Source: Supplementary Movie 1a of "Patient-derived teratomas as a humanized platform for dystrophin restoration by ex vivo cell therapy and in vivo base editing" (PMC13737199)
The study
The authors take induced pluripotent stem (iPS) cells from a patient with a nonsense mutation in exon 6 of DMD, the dystrophin gene (c.433 C>T), correct it with an adenine base editor to make a matched edited line, and compare mutant and edited cells in culture and in teratomas grown in mice.

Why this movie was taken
It is part of the check on heart muscle differentiation. Mutant (uncorrected) iPS cells were put through a chemically defined monolayer cardiomyocyte protocol (CHIR99021, then Wnt C59) over 16 days; the supplement labels this movie M-CM, and its partner, Movie 1B, shows edited cells (E-CM). The image is a single greyscale transmitted-light panel, apparently bright-field, with no visible fluorescent marker. The first and last frames show different fields, so the view moves or changes. The exact day of filming, frame interval, playback speed and scale are not given.

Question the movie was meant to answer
What do cultures of the mutant cells look like after cardiomyocyte differentiation, and what, if any, activity do the cells show?

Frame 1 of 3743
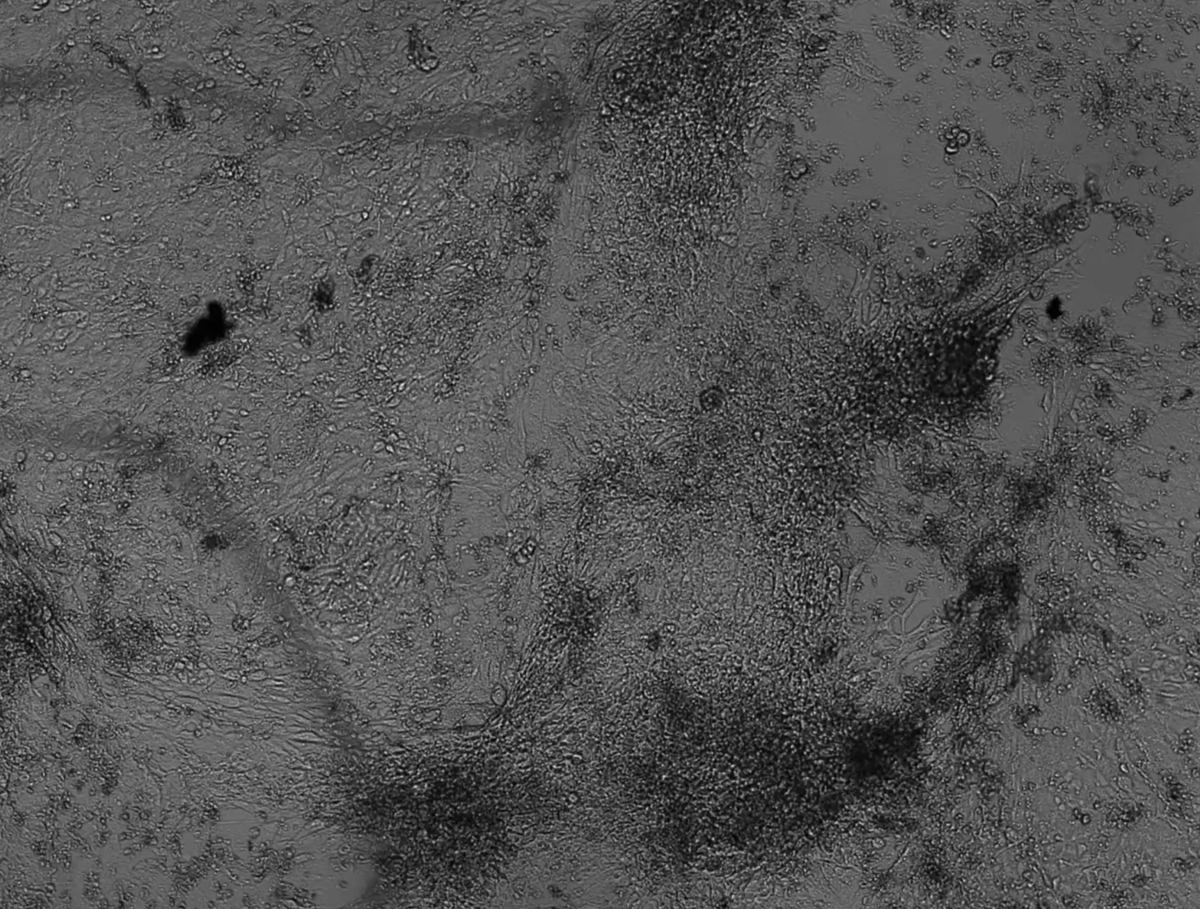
These are patient iPS cells that have been pushed toward heart muscle. CHIR99021 inhibits GSK3 and so switches on Wnt signalling to make mesoderm; Wnt C59 then blocks Wnt secretion, which favours cardiac fate. Successful cardiomyocytes build sarcomeres, fire calcium-driven action potentials and couple through gap junctions, so whole patches can beat together. Dystrophin normally ties cortical actin to the dystroglycan complex and the matrix, protecting the membrane from contraction stress. The exon 6 stop codon should truncate it very early, but in other DMD iPS studies cells lacking dystrophin still become cardiomyocytes and beat. The movie therefore probes whether these mutant cells form contractile tissue at all, rather than dystrophin itself.

At this moment the culture is uneven. Cells have piled into thick, light-blocking ridges and clumps joined by strands, while flatter, elongated cells spread between them and a few branched cells span nearly bare substrate. Cells drawn into parallel streams beside the clumps suggest tension across the sheet, though fibroblast-like cells could produce that too. Many small rounded bodies are probably dead or detached cells, common in this protocol and not evidence of a dystrophin defect. The dense ridges are the likeliest places for beating, but without a marker or motion, one frame cannot identify cardiomyocytes.

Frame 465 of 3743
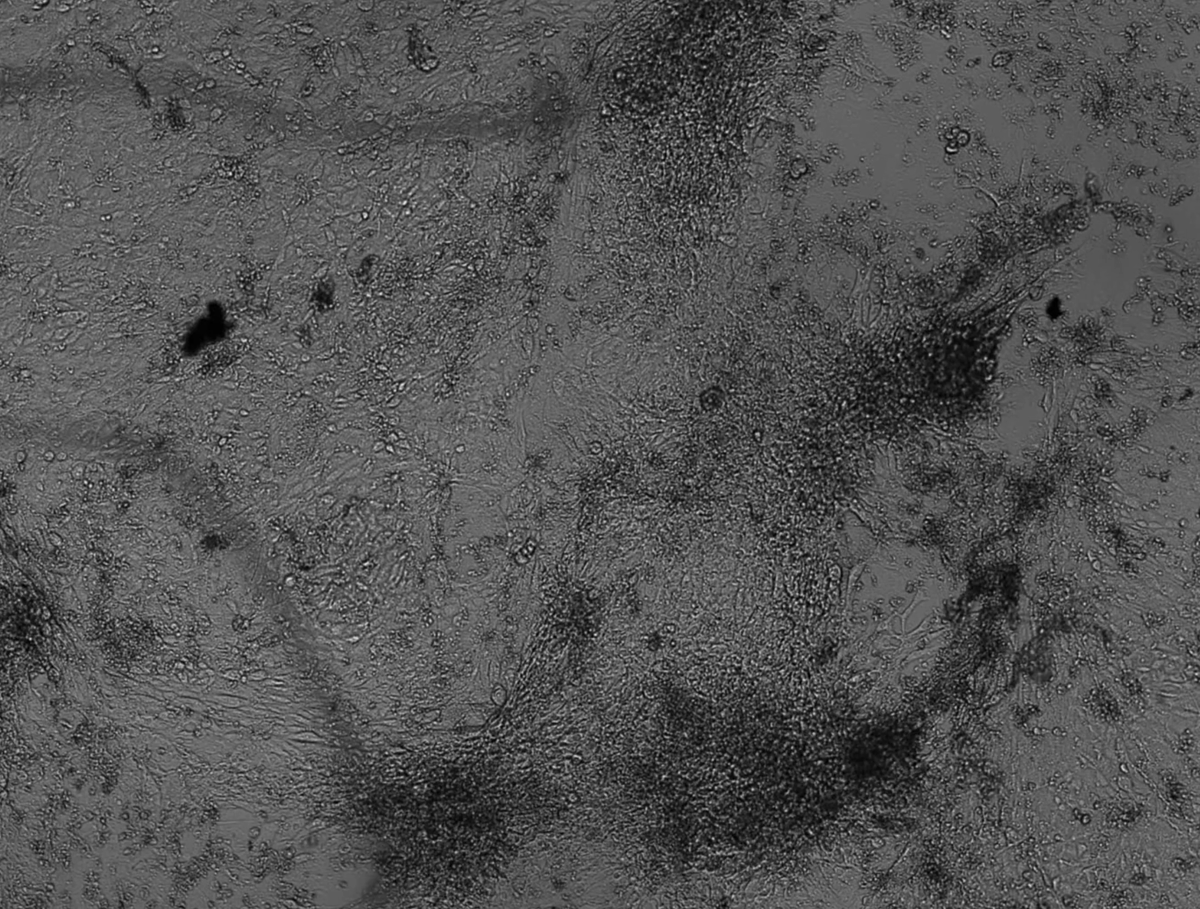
The mutant tissue beats once early in this interval and then rests. Over roughly 30 frames, around frame 127, the dense clumps on either side of the thin patch, the central sheet and the upper ridge are drawn inward by a few micrometres, then spring back to their starting places. Distant flat cells, loose rounded bodies and the branched cells on the bare pocket stay put, so the movement belongs to the connected thick tissue and not to the stage.

A pull that develops and reverses this quickly, everywhere within the same few frames, fits cardiomyocytes: calcium release shortens the sarcomeres, reuptake lets them lengthen, and stretched matrix and neighbours restore the shape. Crawling or fibroblast traction would build far more slowly and would not recoil. For the remaining 300 or so frames the tissue holds still, keeping its strands and attachments. Contraction therefore takes up only a small part of the time, as expected of cells that fire briefly and pause. One beat says nothing yet about rhythm, nor about any effect of dystrophin loss.

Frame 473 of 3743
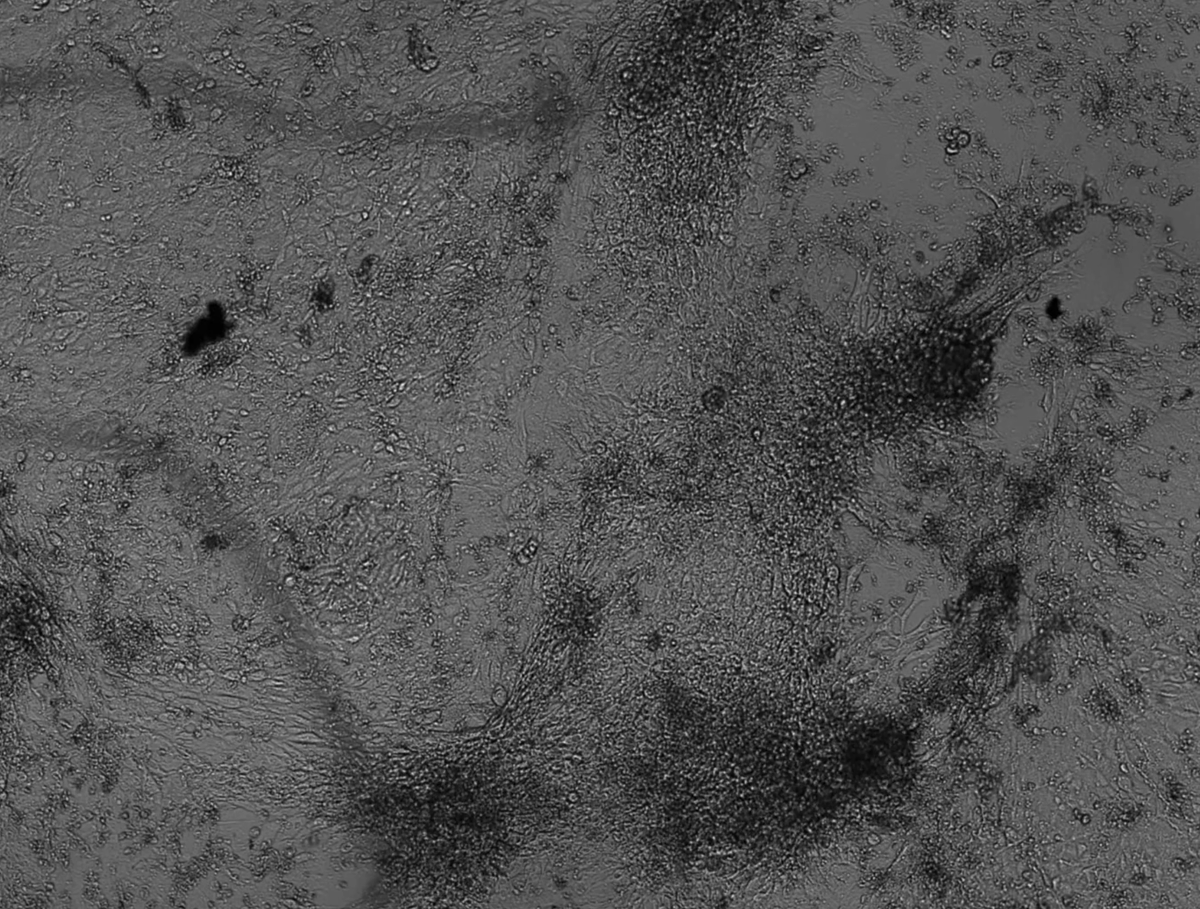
The thick mutant tissue contracts again as a connected sheet, its second beat. Over only a few frames, cells beside the central sheet shift toward it while the dense clumps on its far side and their outer strand are drawn back to meet them. The near margin of the upper ridge also pulls inward, and its packed cells stand out as rounder and more refractile, as shortening and thickening tissue would. Typical moving tissue shifts about 4 µm, and the dense clump beside the thin patch about 10 µm. Distant flat cells and loose bodies stay put, which argues against stage drift or a focus change.

The speed and inward convergence fit calcium-triggered sarcomere shortening, probably spread between cells by gap junctions; fibroblast traction would build far more slowly. The pattern closely repeats the first beat, about 340 frames earlier, as it should if the same muscle fires each time. The small clump across the flat sheet, at the edge of the field, starts slightly before the ridges, so excitation may arrive from that side. Dystrophin loss has not prevented these cells from generating force.

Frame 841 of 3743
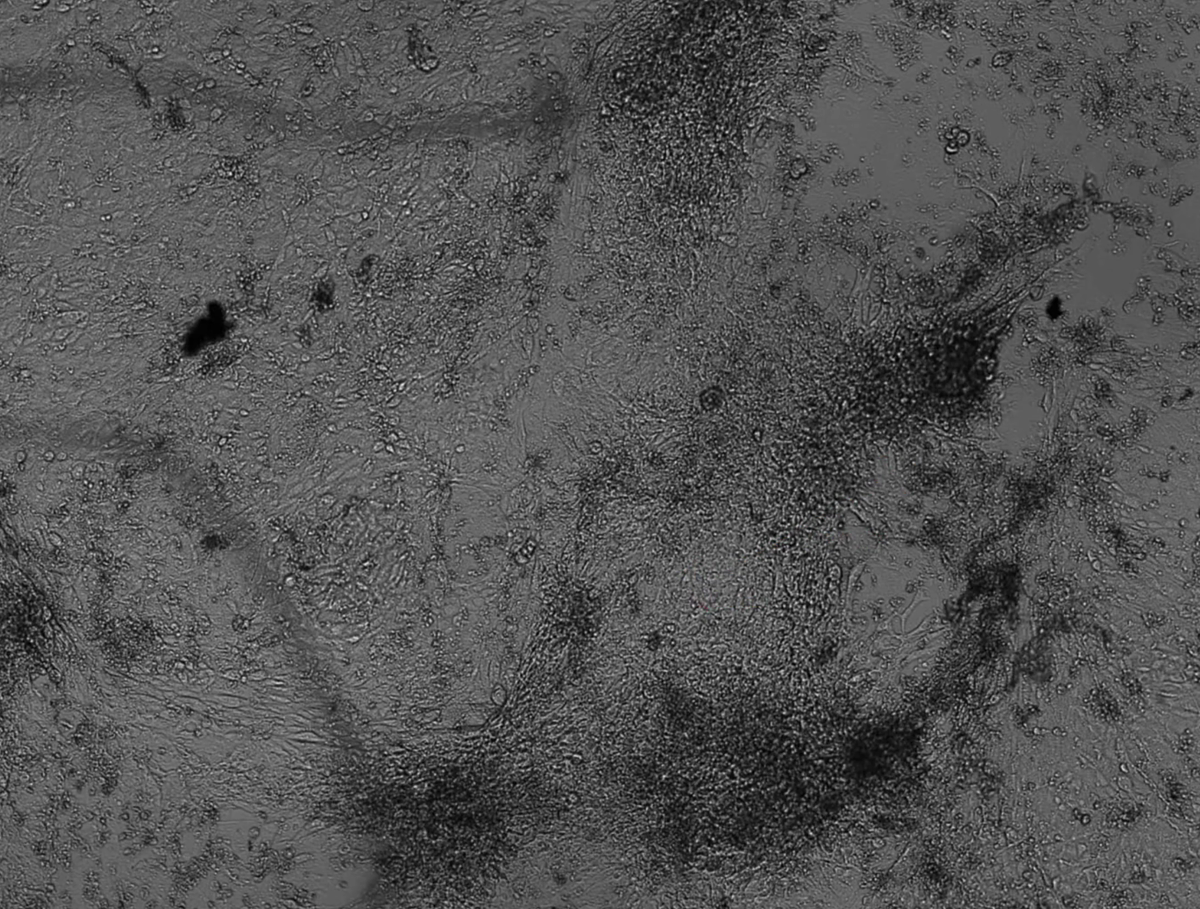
The mutant tissue relaxes and then beats once more. Within about 15 to 25 frames the inward pull has reversed: the dense clumps move outward again, cells on the opposite side of the central sheet slip back, and the near margin of the upper ridge spreads out. The tissue then rests until about frame 757, when the same structures contract along the same lines, peak near frame 764 and recoil within about 20 frames. Flat cells and loose bodies farther off stay put throughout.

This completes the contraction cycle and repeats it. As calcium is pumped back into the sarcoplasmic reticulum and out of the cell, cross-bridges release, and stretched neighbours and matrix probably restore the tissue's length. Repeated, brief, nearly identical pulls are hard to explain by fibroblast traction and make cardiomyocytes the best explanation. This beat follows the last by about 290 frames, against about 340 before, so firing is spontaneous and roughly, not strictly, regular. The strands and attachments show no visible tearing. Without a frame interval, beats per minute cannot be given, nor any subtler dystrophin-related weakness judged.

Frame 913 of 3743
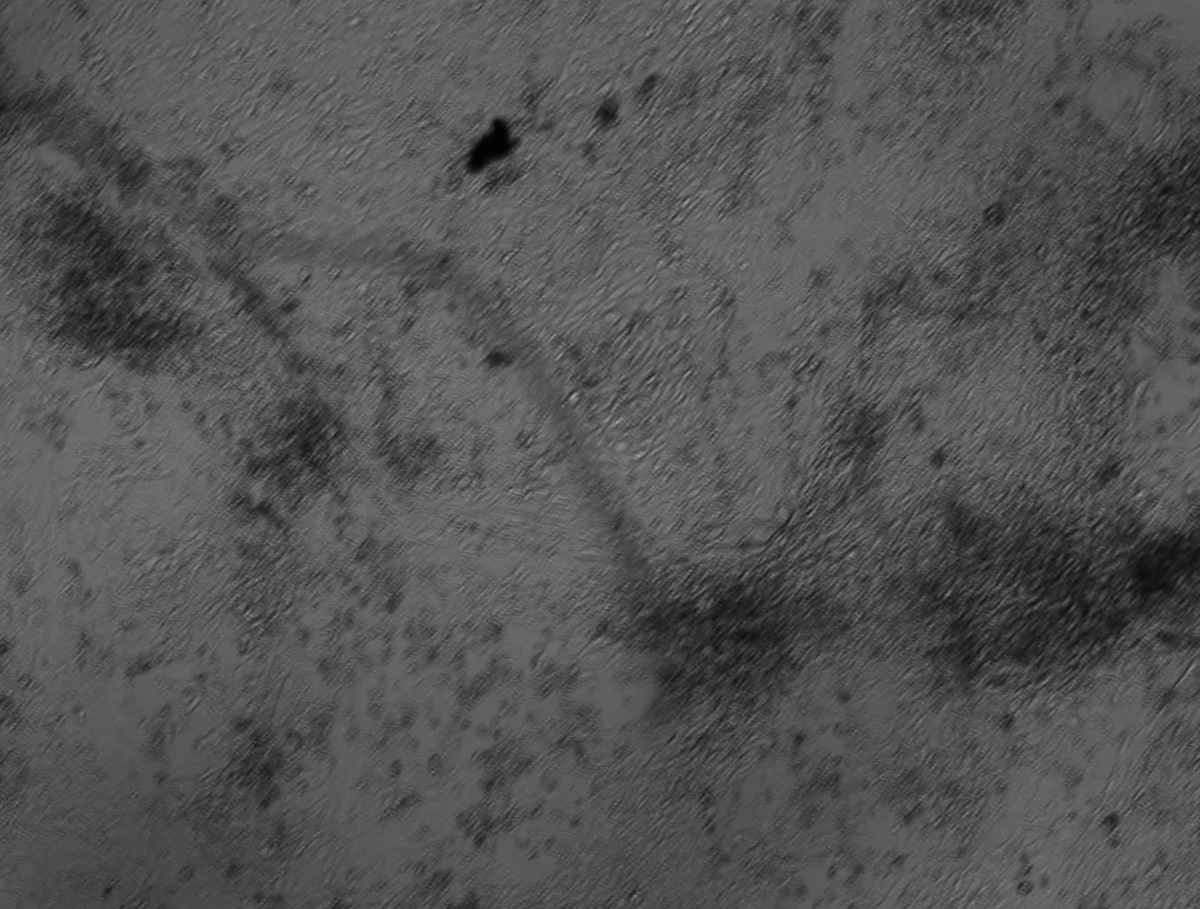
The culture itself shows no measurable contraction or remodelling here. The field is being moved: dense clumps, flat cells and loose bodies all travel together by the same amount, unlike the earlier beat, when only the connected thick tissue shifted. The smeared cell outlines now come from this motion, so they reveal nothing about cell shape or beating.

The move does show that the mutant tissue extends well beyond the first field. A long strand joins the clump formerly at the edge of view, with another dense mass beside it, and aligned cells run between that clump and the lower ridge. Such cords probably form as cells pull on one another and on shared matrix. They could carry force or excitation between patches, but cardiomyocytes and fibroblast-like cells are indistinguishable here, and no beat is visible in the new strand. The earlier contraction evidence stands, limited to the first region.

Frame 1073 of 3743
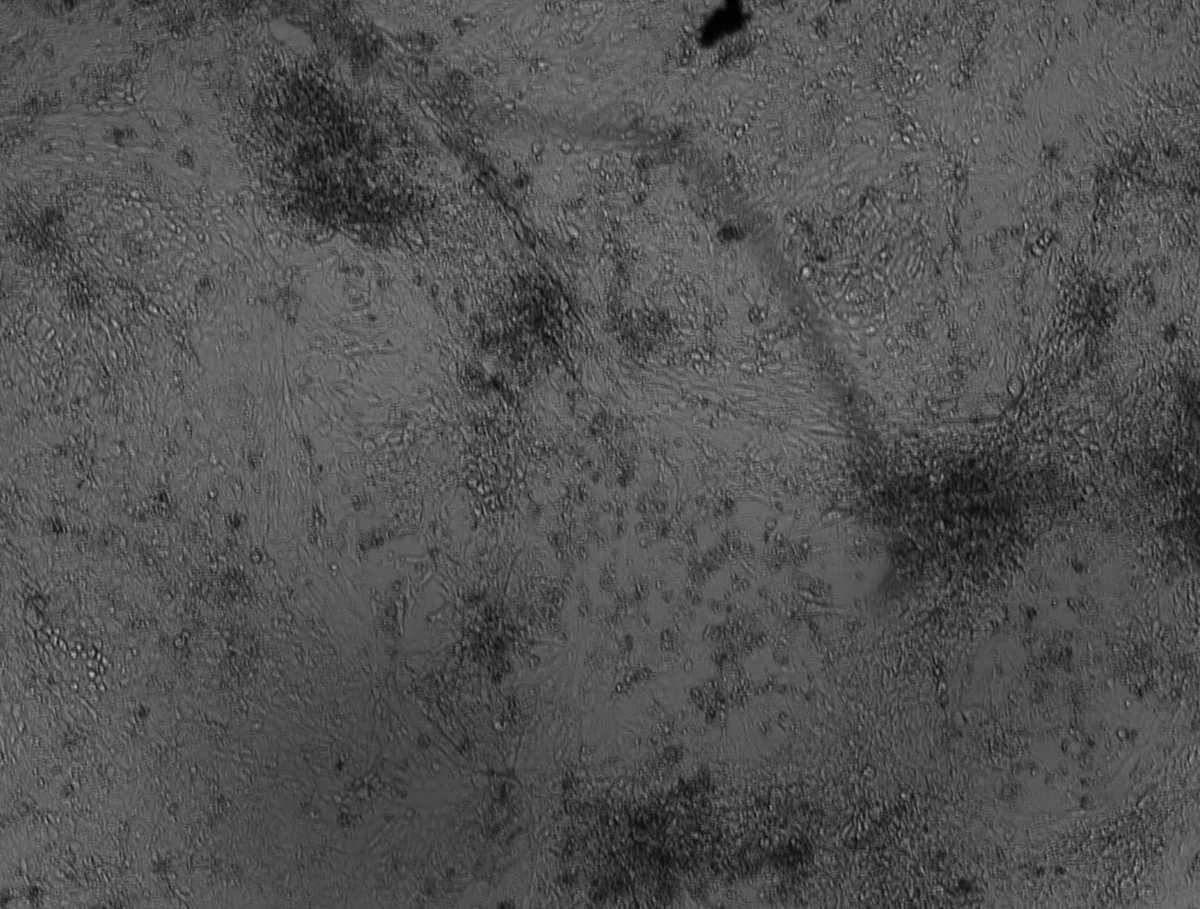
The mutant tissue rests in this part of the culture. Once the view settles, the dense clumps, the cells between them and the loose bodies hold position for over 120 frames, until a final shift and smear that carries everything together, debris included, and so comes from the field moving again. That still stretch is shorter than the roughly 300 frames between earlier beats, so it fits an ordinary pause. The clump at the far end of the long band belongs to the first field and contracted there, so this is not simply a patch without muscle. Nor is the silence evidence of a dystrophin defect.

With the cells now sharp, the architecture suggests standing tension. Elongated cells fan out from a small node below the upper clump, and others radiate from the clump at the far end of the long band. Actomyosin pulling on shared matrix probably aligns them, which fibroblast-like cells do as readily as muscle. The band stays blurred while the cells around it are crisp, so it probably lies above the sheet. Its cellular makeup is unresolved, so my earlier idea that it carries force or excitation remains untested.

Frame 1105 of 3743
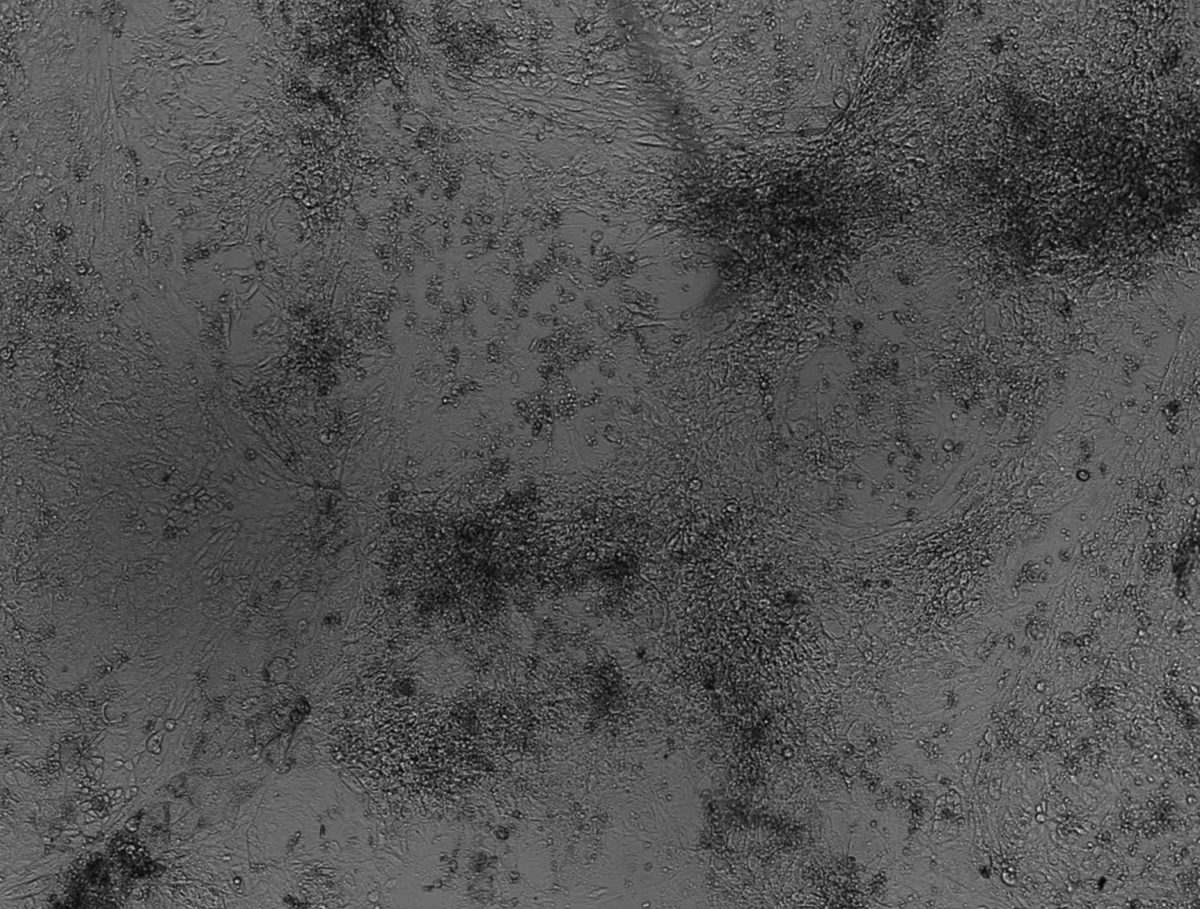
The mutant culture shows no measurable beat here. Clumps, flat cells and loose bodies travel together by the same amount, so the field is moving, and it stops too late to test whether this region contracts.

What the move does add is the extent of the thick tissue. The clump at the end of the blurred band and the larger dense mass joined to it by packed cells are the lower part of the first field, seen again. Below them, a separate ridge continues into a branching column beside thin, debris-strewn patches, and elongated cells curve around one of these patches toward it. The mutant cells have therefore formed a patchy network, probably because local growth, cell loss and actomyosin pulling concentrate cells into ridges and thin the sheet between them. In other cardiac monolayers, beating areas often form connected webs, but non-muscle cells can make similar ridges. The view now holds known beating tissue and this untested lower network together, so it can show whether they fire as one. The band remains blurred although neighbouring cells are sharper, supporting its position outside the sheet's plane.

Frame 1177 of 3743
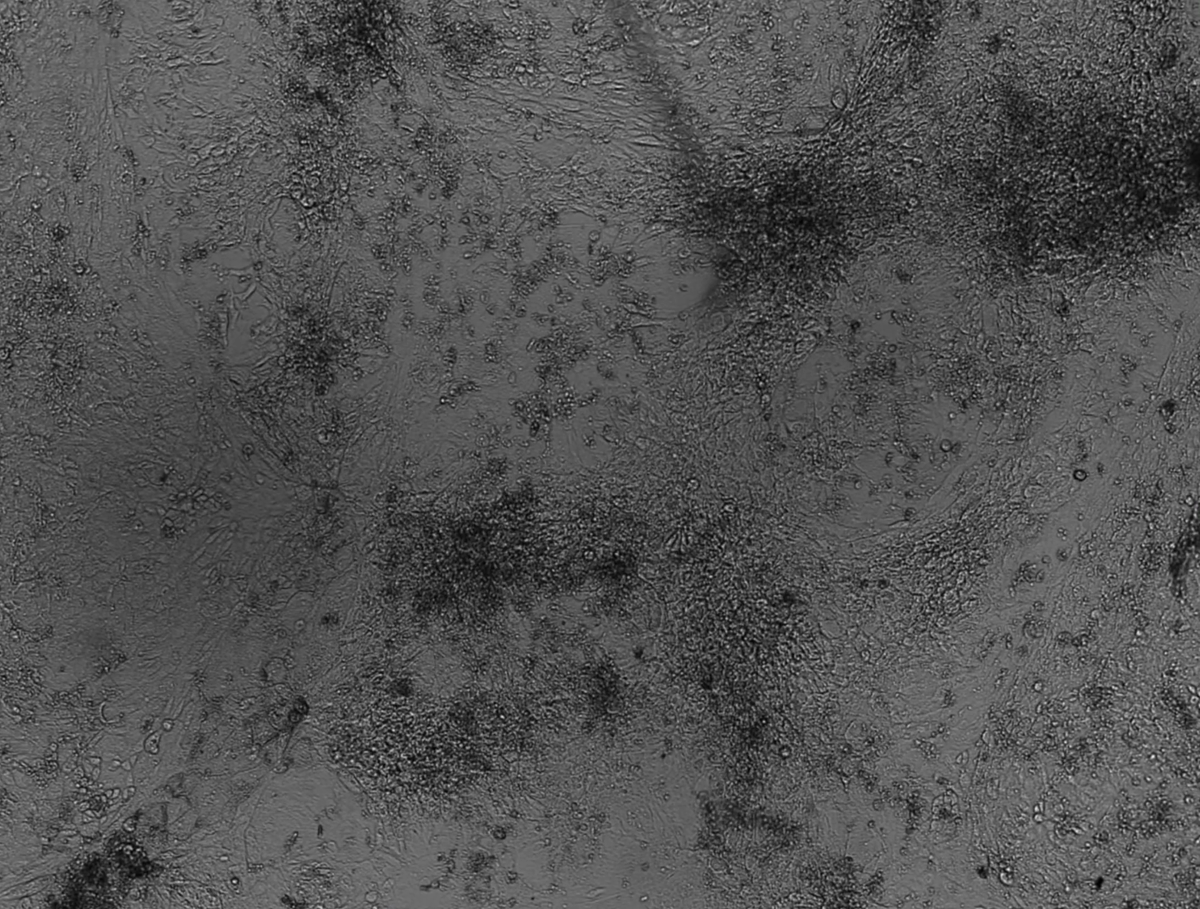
The mutant tissue beats during this interval, and the beat spans the whole visible network. As the field settles, packed cells of the lower ridge, the patch below it, the branching column and the curved cells beside it are pulled in toward the thick tissue near frames 1156 to 1163. The clump at the end of the blurred band and the dense mass beside it, which belong to the first region, contract within the same few frames. By frame 1177 everything has recoiled, apart from a small, uniform drift shared with the loose bodies.

The lower network therefore contains, or is at least pulled by, working cardiomyocytes. The separate ridges each gather toward their own cores, whereas a single distant pull would drag them all one way; local sarcomere shortening is the likelier cause. Near-simultaneous firing across thick masses separated by thin sheet suggests they are electrically linked, through continuous muscle or coupled non-muscle cells, though synchrony alone does not show which. This beat comes about 400 frames after the last one seen, a longer gap than before; another could have been hidden while the field was moving. Loss of dystrophin has not stopped this larger network from contracting together.

